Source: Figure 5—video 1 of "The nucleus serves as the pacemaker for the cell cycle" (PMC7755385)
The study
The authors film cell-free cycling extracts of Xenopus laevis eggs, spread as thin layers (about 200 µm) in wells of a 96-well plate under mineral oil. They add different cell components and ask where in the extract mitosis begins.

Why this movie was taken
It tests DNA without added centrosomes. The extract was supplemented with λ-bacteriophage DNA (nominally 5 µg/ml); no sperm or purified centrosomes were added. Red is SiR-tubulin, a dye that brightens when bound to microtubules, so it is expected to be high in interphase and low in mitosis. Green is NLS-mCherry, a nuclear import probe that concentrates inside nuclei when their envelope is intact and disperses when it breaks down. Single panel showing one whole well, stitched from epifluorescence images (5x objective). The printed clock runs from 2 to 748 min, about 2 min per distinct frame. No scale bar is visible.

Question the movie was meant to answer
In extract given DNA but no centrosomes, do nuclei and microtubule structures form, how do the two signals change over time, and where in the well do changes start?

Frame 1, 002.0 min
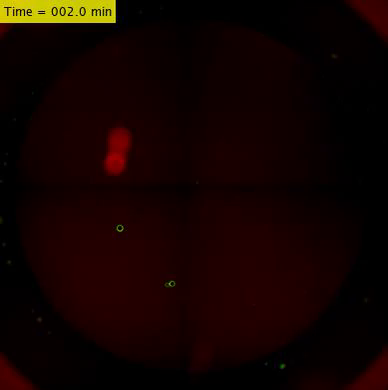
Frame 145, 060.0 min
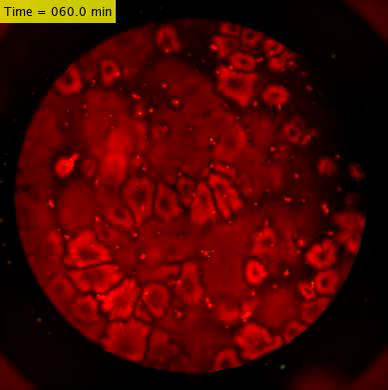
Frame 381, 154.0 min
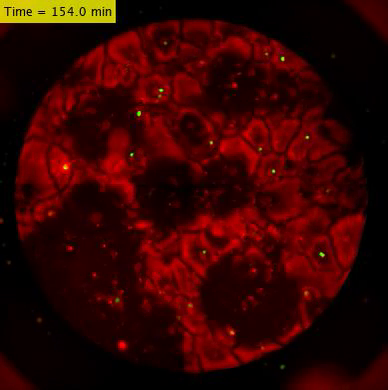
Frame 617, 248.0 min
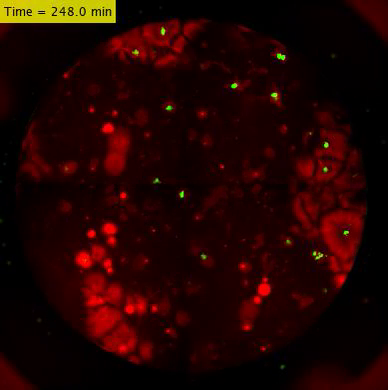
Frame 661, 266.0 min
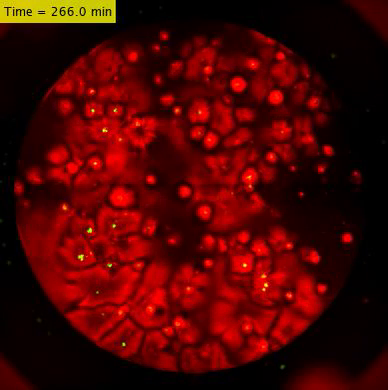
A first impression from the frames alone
Mitotic origin sites are laid down before importing nuclei are visible and reused for several rounds. Frames: microtubule-poor holes open near the same places at about 74 and 112 min, when only tiny NLS-mCherry specks exist, and again at 150, 194 and 236 min, when filled puncta are present. Established: importing nuclei can act as pacemakers in such extracts (PMC7314552). Inference: a positional memory precedes visible import. It could be DNA or chromatin without import, clustered membranes or mitochondria, locally concentrated Cdk1 activators, or well geometry. Nuclei may later form at, or reinforce, places that already lead.

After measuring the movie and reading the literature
Mitosis start sites foreshadow visible nuclei
In two frog egg extracts given phage DNA, some places where mitosis began early were reused in the next round and later held visible nuclei, but in the main movie faint nuclei were probably already at many of them.

The reader proposed that places where mitosis starts are fixed before importing nuclei are seen, and are reused for several rounds. Reuse is real from one round to the next. The claim about nuclei is left open for 74 min and weakened for 112 min.

I mapped when each point loses microtubules in every mitosis. The round at 71-84 min starts at 31 interior places. Of 23 places in the next round, 14 lie within about 160 µm of one of these, against 18% by chance. Further apart, exact overlap is not clearly above chance: 6 of 16, 3 of 10, 2 of 12. Memory of points is thus a relay, although broad early and late regions last longer.

Were nuclei there? At 112 min, yes: Figure 5A shows what appears to be this well with dozens of nuclei that the movie's dim green hides, and labels nearly all interior sources nuclear. At 74 min the evidence is mixed. Green puncta at 60-70 min lie within about 100 µm of 20 of 31 sources, against 5.7 expected, but only 9 are green-dominated, and 11 sources have none. Green-dominated puncta fill and empty with the cycle as nuclei should. Yet red foci in mitosis co-locate as well, and the earliest sources are not the greenest.

The second phage-DNA movie speaks more for the reader. With centrosomes added, early sources do not sit on visible green (1 of 27), and Figure 5E marks most as 'other' in M2 but nearly all as nuclear by M4. Its sources at 66-80 min nevertheless predict nuclei visible an hour later (9 of 27, against 3.2). In the main well 15 of 31 do so, against 7.4, while the first mitosis predicts nothing. So in two of two DNA wells some start sites foreshadow visible nuclei.

The simplest cause is small nuclei below the display threshold that later grow. Non-importing chromatin, membranes or microtubule foci fit nearly as well; centrosomes may anchor sites in the second well. No label here can decide. Reuse itself needs no DNA: it recurs, with few sources, in the no-DNA well, and leads halve each round, as phase carry-over or regression to the mean would give.

The paper says strong phage-DNA sources become dominant but that with sperm, nuclear sources are generally new. Nolet and colleagues (PMC7314552) link pacemakers to nuclear import. What remains new is modest: a count, in two wells, of early sources that later hold nuclei.

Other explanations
1. Chromatin, membrane or microtubule foci lead before import, and nuclei form there later. For: all of the AGAINST list; B sources predict later nuclei in 2 of 2 DNA wells. Against: printed nuclei at the 112-min round in the main well. About 20%; no label separates it from dim nuclei.
2. Pure phase carry-over. For: leads halve each round (regression to the mean adds); reuse in the no-DNA well. Against: does not explain B sources predicting nuclei. About 10% alone, likely a contributor.
3. Microtubule-poor aster centres taken as mitosis (labelled in Fig 2A). For: the lower-left site is a dim aster centre from 60 min. Against: holes spread and merge within about 10 min. Nuclei at aster centres could link the two. Under 10%.
4. Geometry or seams. Near stitching seams: 7 of 31 B, 4 of 23 C, 4 of 16 D sources, area 13%: a mild excess, too few to explain reuse. Under 5%.

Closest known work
Nearest: PMC7755385 (source, opened): same well, sources near nuclei beyond chance, strong ones become dominant. Left as new: early sources predict later visible nuclei in 2 DNA wells, not measured there.
PMC7314552 (Nolet et al. 2020, opened at passages): nuclei define pacemakers, brighter import predicts pacemaker location; tubes with sperm nuclei, and the passages I read do not test sites before import.
PMC11237086 and PMC5922972 (abstracts only): wave speed; oscillators in droplets; not origin position.

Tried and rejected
Half-drop timing left gaps at early sources, so steepest-fall timing was used. The 36-min timing map is noisy at this frame rate, so its null result is weak. A shallow non-mitotic dip in the no-DNA well was first counted as a round and removed. Timing at green-punctum positions, rather than at sources, was weak for the 74-min round (p=0.057). Weak-green detection in the brighter-red movies partly picks up dark compartment lines (33% at 60-68 min with centrosomes); excluding these did not restore co-location (2 of 27 within 12 px), though the same detector finds nuclei there later. No-DNA well: 0 of 15 sources near green, as expected. Red specks at a loose threshold (320) are too dense to test. My first draft called the reader's idea unsupported and the matter ordinary; checks made me withdraw that. Four literature searches found no paper on source position before import.

